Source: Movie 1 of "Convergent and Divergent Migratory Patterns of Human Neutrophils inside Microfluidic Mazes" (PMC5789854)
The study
The authors load neutrophils isolated from the blood of healthy volunteers into devices with small mazes, each ending in a chemoattractant reservoir, and compare how the cells move in gradients of LTB4, fMLF, C5a and IL-8, alone, combined or with kinase inhibitors.

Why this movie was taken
It is the example for LTB4 alone (10 nM, no inhibitor). One maze is shown, its long axis horizontal: a grid of crossing channels (10 × 10 µm in section, nodes 50 µm apart, about 350 by 550 µm overall) between the cell-loading channel and the reservoir. The frames do not label which end is which. LTB4 is highest at the reservoir. Greyscale transmitted-light-type image, 10X objective, 37 °C; no cell label is mentioned. The paper does not describe the small bright dots. The printed clock runs from 0 to 180 min over 91 frames, so about 2 min per frame (acquisition was every 40 s). No scale bar.

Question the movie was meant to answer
Do neutrophils enter the maze in an LTB4 gradient, and what routes do they take and where do they end up over 3 h?

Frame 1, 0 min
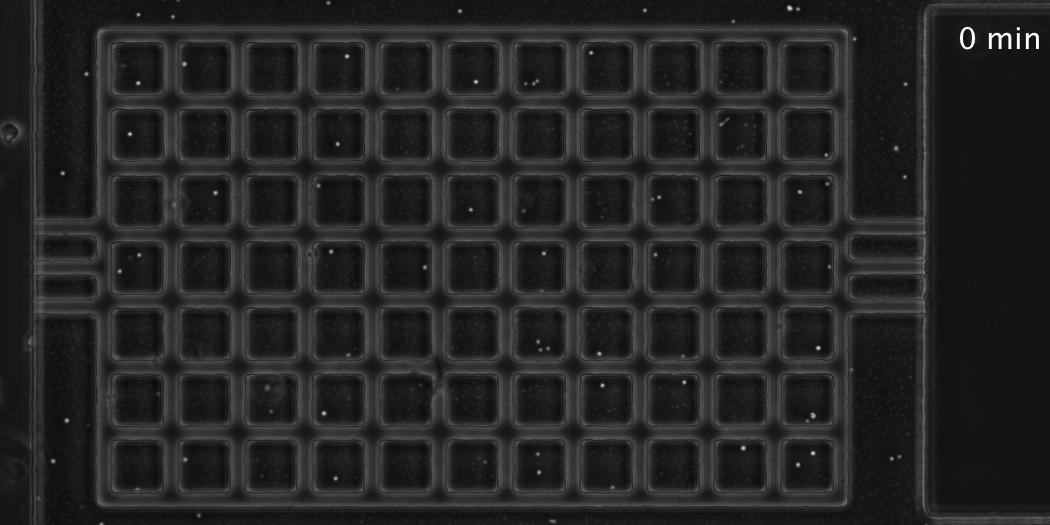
This system is human blood neutrophils facing a gradient of LTB4, a lipid attractant that neutrophils sense through the Gi-coupled receptor BLT1. From other work, receptor signalling through PI3K and Rac builds an actin-rich front while RhoA and myosin contract the rear, so a resting round cell polarises and crawls. A neutrophil is about as wide as these 10 µm channels, so it should nearly plug its lane and face a choice of direction at every node. Activated neutrophils also make and break down LTB4, so early cells may reshape the signal for later ones. The experiment asks whether cells enter, how directly they cross, and whether they stay at the source.

At 0 min migration through the maze has not visibly begun: no clearly polarised cell occupies the lanes. A rounded, cell-sized body lies in the channel at the left edge, with fainter ones near it, whereas the chamber at the opposite end looks empty. The left is therefore probably the loading side and the right the LTB4 reservoir, to be tested by the direction of entry. The small bright dots sit mostly over the solid blocks and walls, where cells cannot crawl, so they are probably not neutrophils. Faint irregular shapes in a few lanes could be debris or cells; only movement will tell.

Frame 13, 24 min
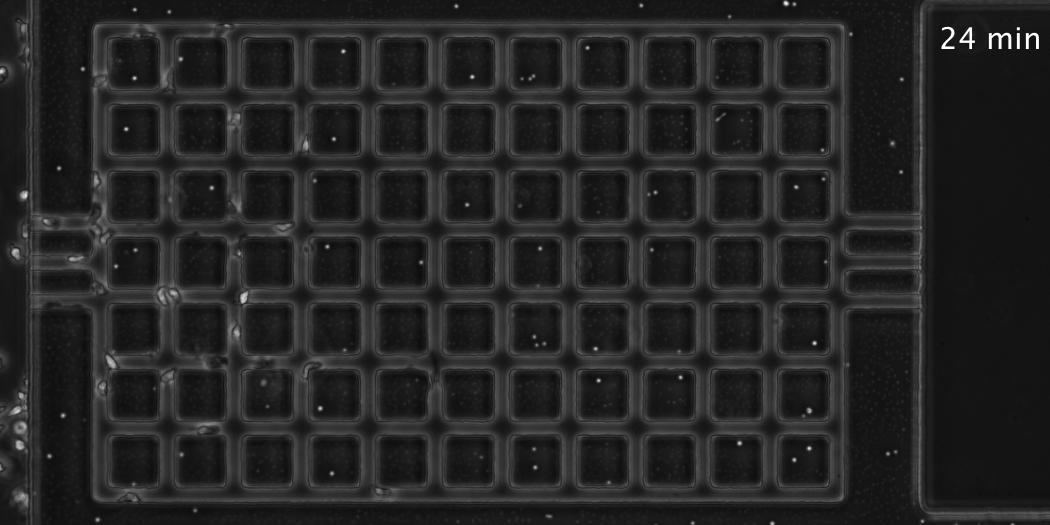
The neutrophils have polarised and are invading the maze from the left, which supports that side as the loading channel and the right as the LTB4 source. Cells gather along the loading wall while the maze stays empty through 8 min. The first reach the inner ends of the entry channels by 12 min, and entry quickens after 16 min. The lag probably covers cell arrival, gradient formation and polarisation. Elongated, wedge-shaped bodies squeezed into the lanes suggest crawling rather than drift.

By 24 min the leaders are about four to five blocks in, a net advance of roughly 13–18 µm/min since 12 min, yet the right half is empty. The cells also fan out from the central entrances to both long edges. Cross-lanes should carry little gradient, so sideways turns are probably weakly guided, perhaps pushed by crowding or by local LTB4 depletion or release; these frames cannot separate those. The dots and the irregular shapes in the mid-maze lower lanes stayed put, so they are not migrating cells.

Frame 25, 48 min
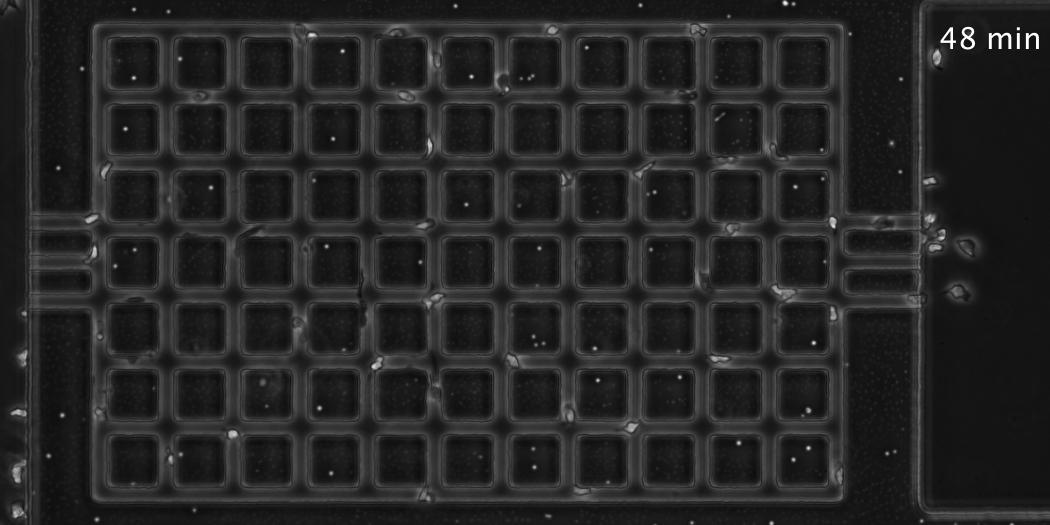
The neutrophils have crossed the maze and are entering the LTB4 reservoir, confirming the right side as the source. The leading edge moves from about the fifth column at 24 min to the far edge by 40 min, roughly 20 µm/min, so the leaders keep or slightly raise their pace. That fits sustained polarity, with actin-driven fronts and contractile rears renewed along the gradient.

Routes remain varied: cells occupy most rows, including both long edges, and use cross-lanes as well as long lanes. By 44 min, several gather at the far edge beside the exit channels and one is already in the reservoir; by 48 min about eight are there, most near the exit mouths. LTB4 enters through these central exits, so near them cross-lanes probably do carry a gradient, unlike mid-maze. Whether arrivals stay cannot yet be judged.

New cells still enter, but the first columns are sparser and fewer cells line the loading wall, probably because the nearby supply is running down.

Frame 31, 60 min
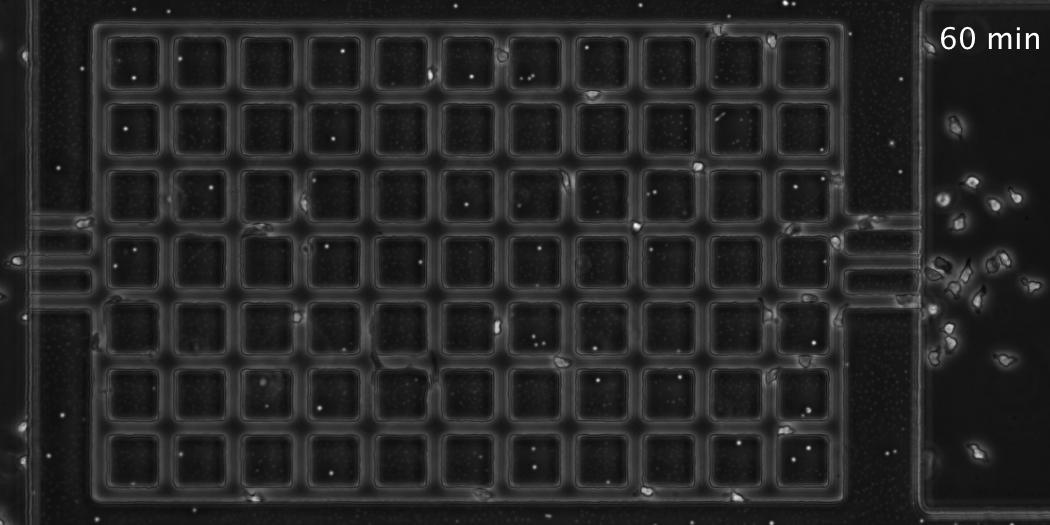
The neutrophils are now arriving in the LTB4 reservoir faster than they leave it: visible cells there rise from about eight to more than twenty, mostly after 54 min. The count stays near ten until then, partly because early arrivals crawl deep enough to approach or pass the edge of view. Net retention is therefore clear, though at 2-min sampling individual returns into the maze cannot be excluded.

Inside the reservoir the cells stay elongated, some with narrow tails, but their axes point in different directions and they spread away from the exit mouths. That suggests they remain activated while losing a common direction, probably because LTB4 is nearly uniform here: BLT1 signalling still drives motility but offers little to steer by. They have not packed into a tight cluster, so a swarm sustained by LTB4 relay is not evident.

Behind them the maze is thinning, especially its first columns, while cells queue near the exits. A few still enter, so recruitment has slowed rather than stopped.

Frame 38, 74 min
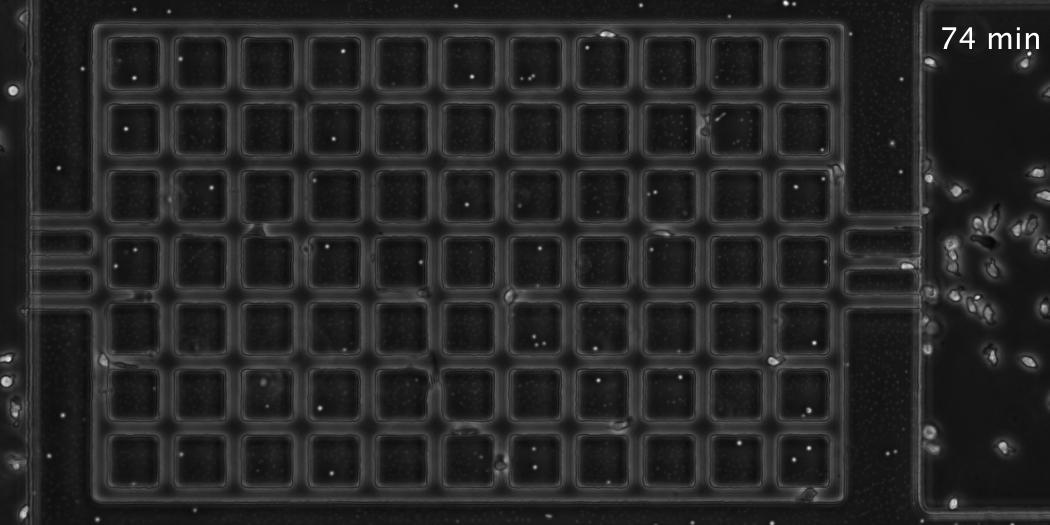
The neutrophil wave is draining from the maze into the LTB4 reservoir. Cells in the lanes fall to roughly half their number at 60 min, while the visible reservoir population rises to about thirty, with others probably beyond view. Net retention continues, although brief returns could be missed.

Arrivals crowd the exit mouths, notably around 68–72 min, then loosen and spread by 74 min. This looks like a queue dispersing rather than a growing swarm. Cells stay elongated or lobed and keep changing position, consistent with continued actin-driven motility under weak directional guidance. Some line the reservoir's near wall well away from the exits, perhaps because contact with the wall steers them.

Entry is now sporadic, yet several cells remain in the loading channel, so falling supply alone may not explain the slowdown. They could be less responsive, or the gradient reaching them could be weaker, perhaps through LTB4 breakdown. Two cell-sized bodies stay almost fixed in the early columns for about 10 min while others pass. Both places were clear when the maze was empty, so these are most likely neutrophils that crawled in and stalled, not old debris.

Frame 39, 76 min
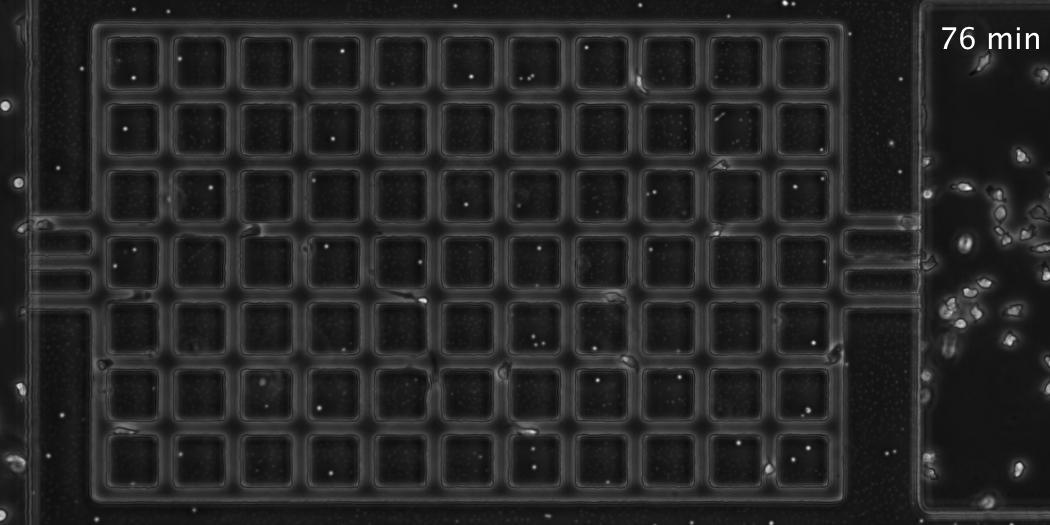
The remaining neutrophils keep crossing as individuals, showing that late cells can still polarise and steer after the main wave has passed. If the nearest bodies are the same cells, several advance about one block in 2 min, near 20–25 µm/min and close to the leaders' pace; others turn into cross-lanes. So guidance appears to persist, and a wholly collapsed gradient is a poor explanation for the sparse traffic. A new cell in an entry channel shows recruitment continues, and maze numbers barely change over this interval.

One cell emerges from the middle exit while another reaches the upper exit mouth, so delivery to the LTB4 reservoir continues. There, neutrophils change position and shape with no shared heading. About six form a loose group beyond the lower exit, but this could be a chance encounter rather than LTB4-driven swarming. Cells along the near wall have also shifted, consistent with crawling along it.

In the early columns, the stalled cells scarcely move while others travel past, so the stalling is local rather than part of a general arrest.

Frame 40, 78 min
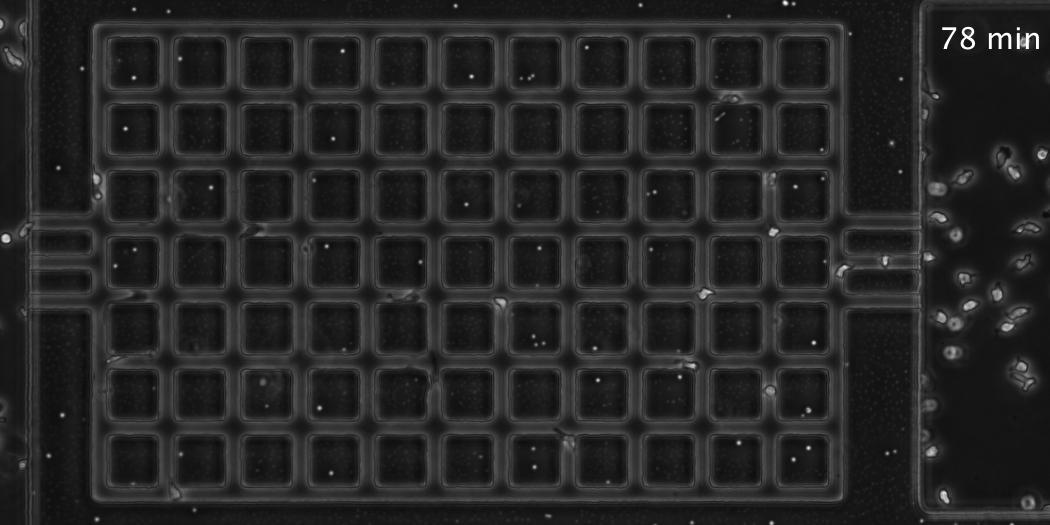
The neutrophils in the far columns are converging on the exits, so late cells still seem to steer by LTB4. If nearest bodies are the same cells, several in the middle lanes advance 45–70 µm, or about 22–35 µm/min, matching or exceeding the leaders. Another appears to climb a cross-lane near the far edge toward the exit rows. At the loading end, the new entrant has probably turned into the first cross-lane, where guidance should be weak. A few early-column bodies stay fixed, as before.

The cell at the upper exit has probably emerged, while two more occupy the middle exit channel and its inner mouth. One of these lacks an obvious predecessor in the maze, so a brief return from the reservoir is possible.

The loose group beyond the lower exit has scattered, favouring chance crowding over swarming. Visible reservoir numbers stay near thirty as cells keep changing shape and heading, consistent with motility without shared direction.

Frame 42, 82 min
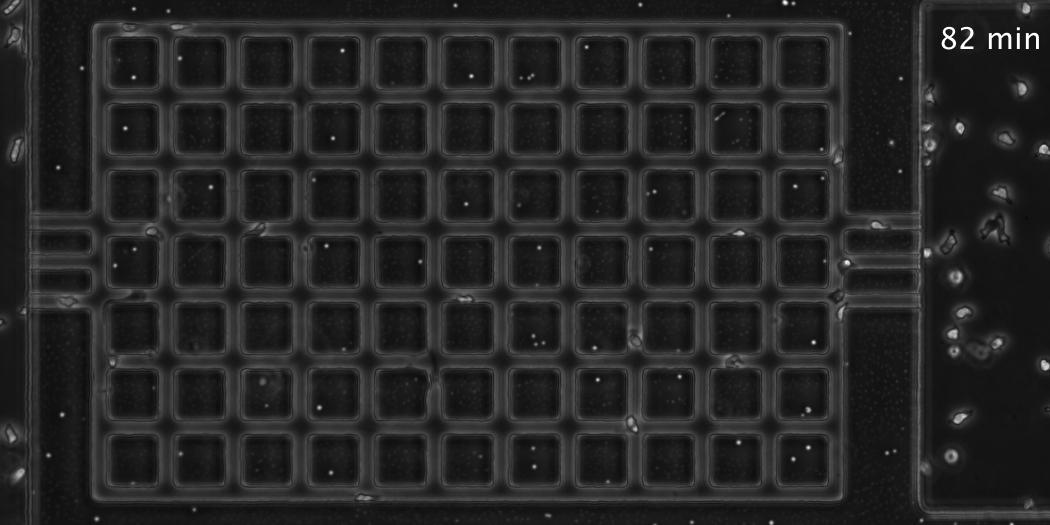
The neutrophils still in the maze are funnelling onto the exits from both sides. One that probably crossed in the second lane turned down the far-edge cross-lane by 82 min, while another seems to have climbed it from below. These opposite turns support the idea that LTB4 spreads from the exits and steers cells sideways here, though channel geometry could contribute. Another cell is in the upper exit channel. One at the middle exit's inner mouth is either pausing or a replacement.

Near the loading side, two entrants climb the first cross-lane and then turn into the top lane. A lone cell that had worked down into the bottom lane covers about 65–75 µm per 2 min, so a sideways detour need not stop a cell from running forward. Two more cells enter, so recruitment continues at a trickle.

Visible reservoir cells fall from nearly thirty to just over twenty without a matching surge in the maze. They have probably crawled deeper, out of view, as expected for motility with weak guidance, though occasional returns remain possible.

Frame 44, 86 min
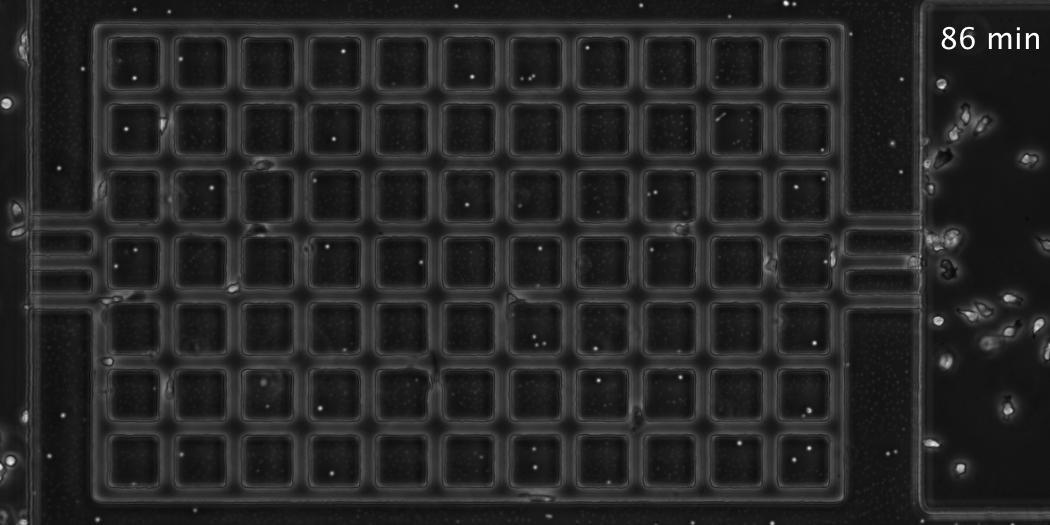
The neutrophils keep reaching the reservoir through all three exits, and several turn back from the maze's edges toward the exit rows. Both cells that had climbed to the top lane leave it by turning down cross-lanes, whereas the lone bottom-lane cell still covers about 65 µm per 2 min along its lane.

One cell at a lower node shows hesitation: by 84 min it has become a flattened star reaching toward several lanes, then by 86 min it draws into the cross-lane leading toward the exit rows. Probably competing actin-rich fronts sampled the lanes until one won.

Near the exits, a cell descends the far-edge cross-lane quickly, then slows beside the middle exit while another occupies its outer end, perhaps briefly blocking it. A new cell climbs the first cross-lane, so recruitment continues. Visible reservoir numbers recover slightly, to about twenty-five; the loose groups there may again be transient.

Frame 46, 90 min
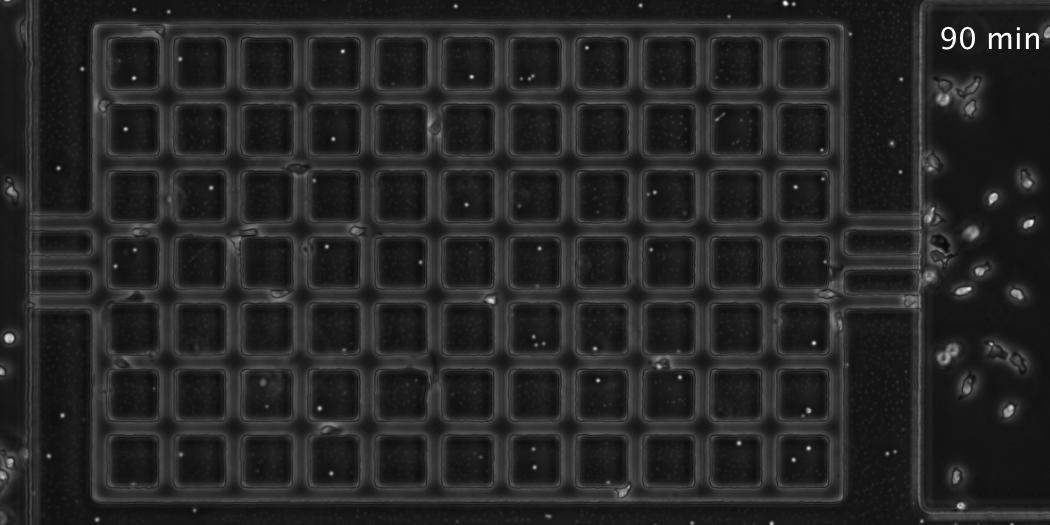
The neutrophils still respond to LTB4, but progress is stop-and-go. The cell that hesitated at the lower node climbs its chosen cross-lane by 88 min and has turned toward the reservoir by 90 min, consistent with one actin-rich front winning. The bottom-lane runner covers about 60 µm, then barely moves after 88 min as it nears a node. A central cell stays near its node throughout, perhaps between polarised states.

Recruitment is slightly refreshed: one cell occupies the middle entry channel at 88 min, and more bodies fill the early maze by 90 min. If nearest bodies match, some run 60–75 µm per 2 min toward the reservoir, while others climb to the top lane or along the loading-side edge, where guidance should be weak.

At the lower exit, a cell sits in the outer end while others gather around the inner mouth. These outnumber their obvious predecessors, so a return from the reservoir is possible but unproven. The reservoir count holds near twenty-five and its groups reshuffle, again without sustained swarming.

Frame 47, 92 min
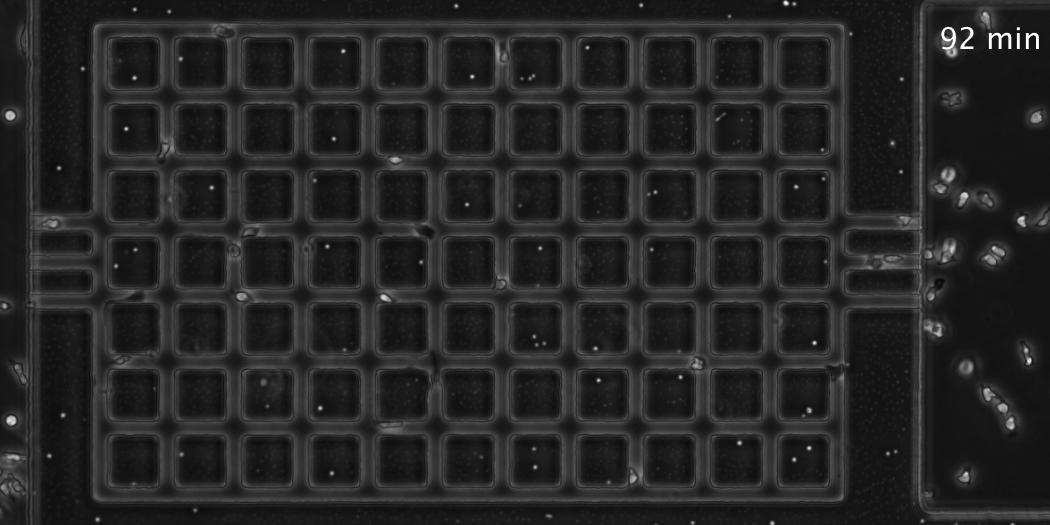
The neutrophils are still moving toward the LTB4 source, and two paused cells have now chosen a turn. The bottom-lane runner has entered the cross-lane leading toward the exit rows, so its halt probably let competing fronts sort out a direction. The central cell has also moved into a cross-lane, favouring slow repolarisation over permanent arrest. Elsewhere, if nearest bodies match, forward runs cover about 45–75 µm in 2 min, and a new cell occupies the upper entry channel.

At the far edge, two cells from around the inner mouths are probably those now in the middle exit, while another seems to have descended the edge cross-lane, away from the exits. Guidance there is therefore imperfect. A cell at the upper exit's outer end lacks a nearby maze predecessor but had neighbours just outside, making a brief return from the reservoir plausible. The reservoir count stays near twenty-five; a short file of cells could be chance contact or following, not evident swarming.

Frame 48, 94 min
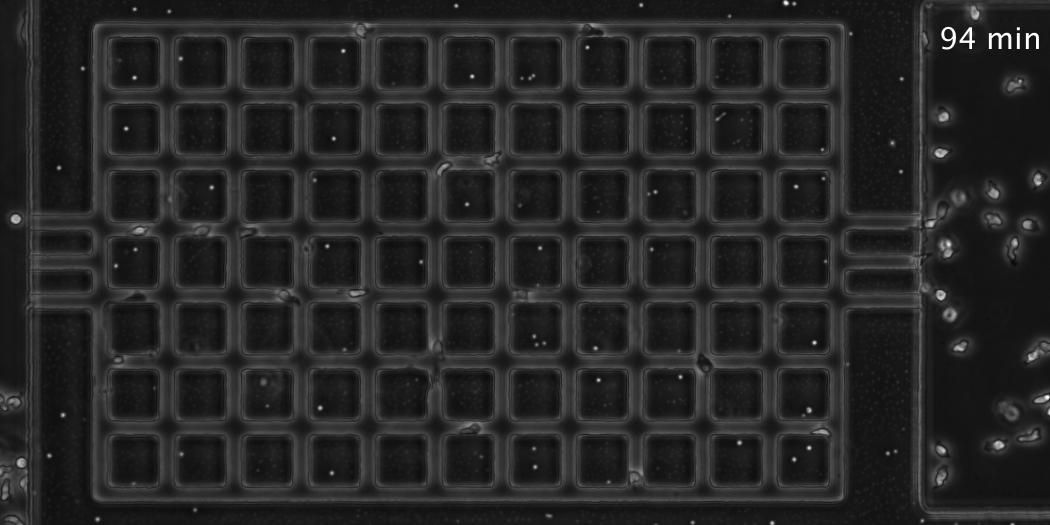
The neutrophils have cleared the exits: the two cells in the middle channel have probably entered the LTB4 reservoir, while one at the upper exit now straddles its mouth, pointing outward. That cell is therefore being delivered; since the channel looked empty at 90 min, it may still have dipped in briefly from the reservoir before turning back. The final columns are nearly empty, so supply to the exits should dip briefly.

Upstream, the upper-entry cell has probably run about 65 µm into the maze, and a lower-lane cell about 60 µm. A top-lane cell may have covered 100 µm, though matching is uncertain at that speed. By contrast, the former bottom-lane runner has hardly moved in its new cross-lane, so its turn did not end the pause, and another cell remains angular at a node. The cell descending the far edge has apparently turned back into a lower lane, a second step away from the source, so guidance there is fallible.

In the reservoir the file has broken up, favouring transient contact. The count remains near twenty-five.

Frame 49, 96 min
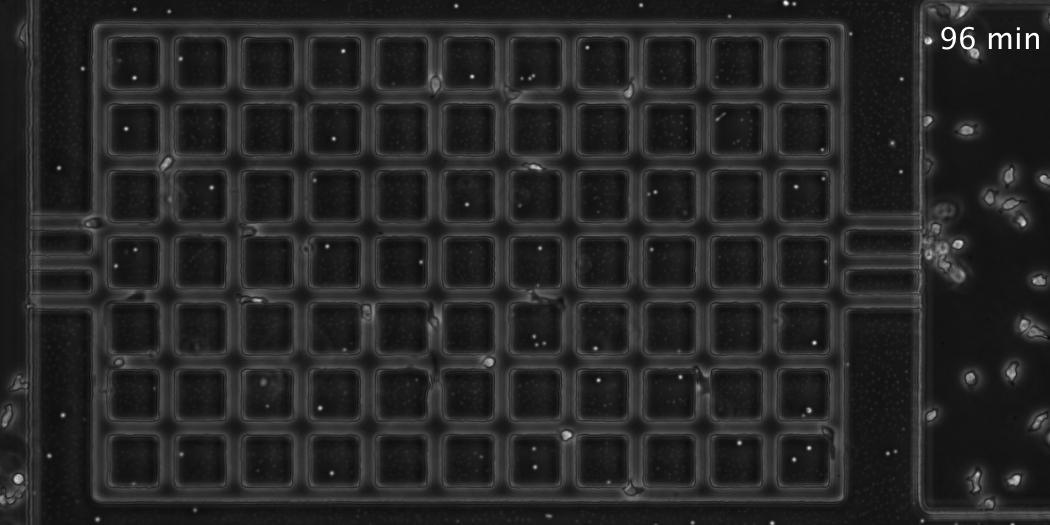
The neutrophils just inside the LTB4 reservoir have drawn into a loose group of about eight outside the upper and middle exits. The exit-channel cells have come out, and the pair near the middle mouth and those near the lower mouth probably joined them. Some cells overlap at different heights, suggesting they crowd on one another. Local LTB4 release could attract neighbours, but newly delivered cells meeting slow ones would look the same; only persistence would favour swarming. The visible count stays near twenty-five.

In the maze, one lower-lane cell runs about 70 µm, and the top lane empties as its cells probably turn down cross-lanes. Others take poor routes: the former bottom-lane runner slips back toward its lane, the angular cell stretches away from the exit rows, and the far-edge cell bends around a corner, extending farther down. Probably new fronts win there despite weak guidance. A fresh cell reaches the maze through the upper entry, so recruitment continues.

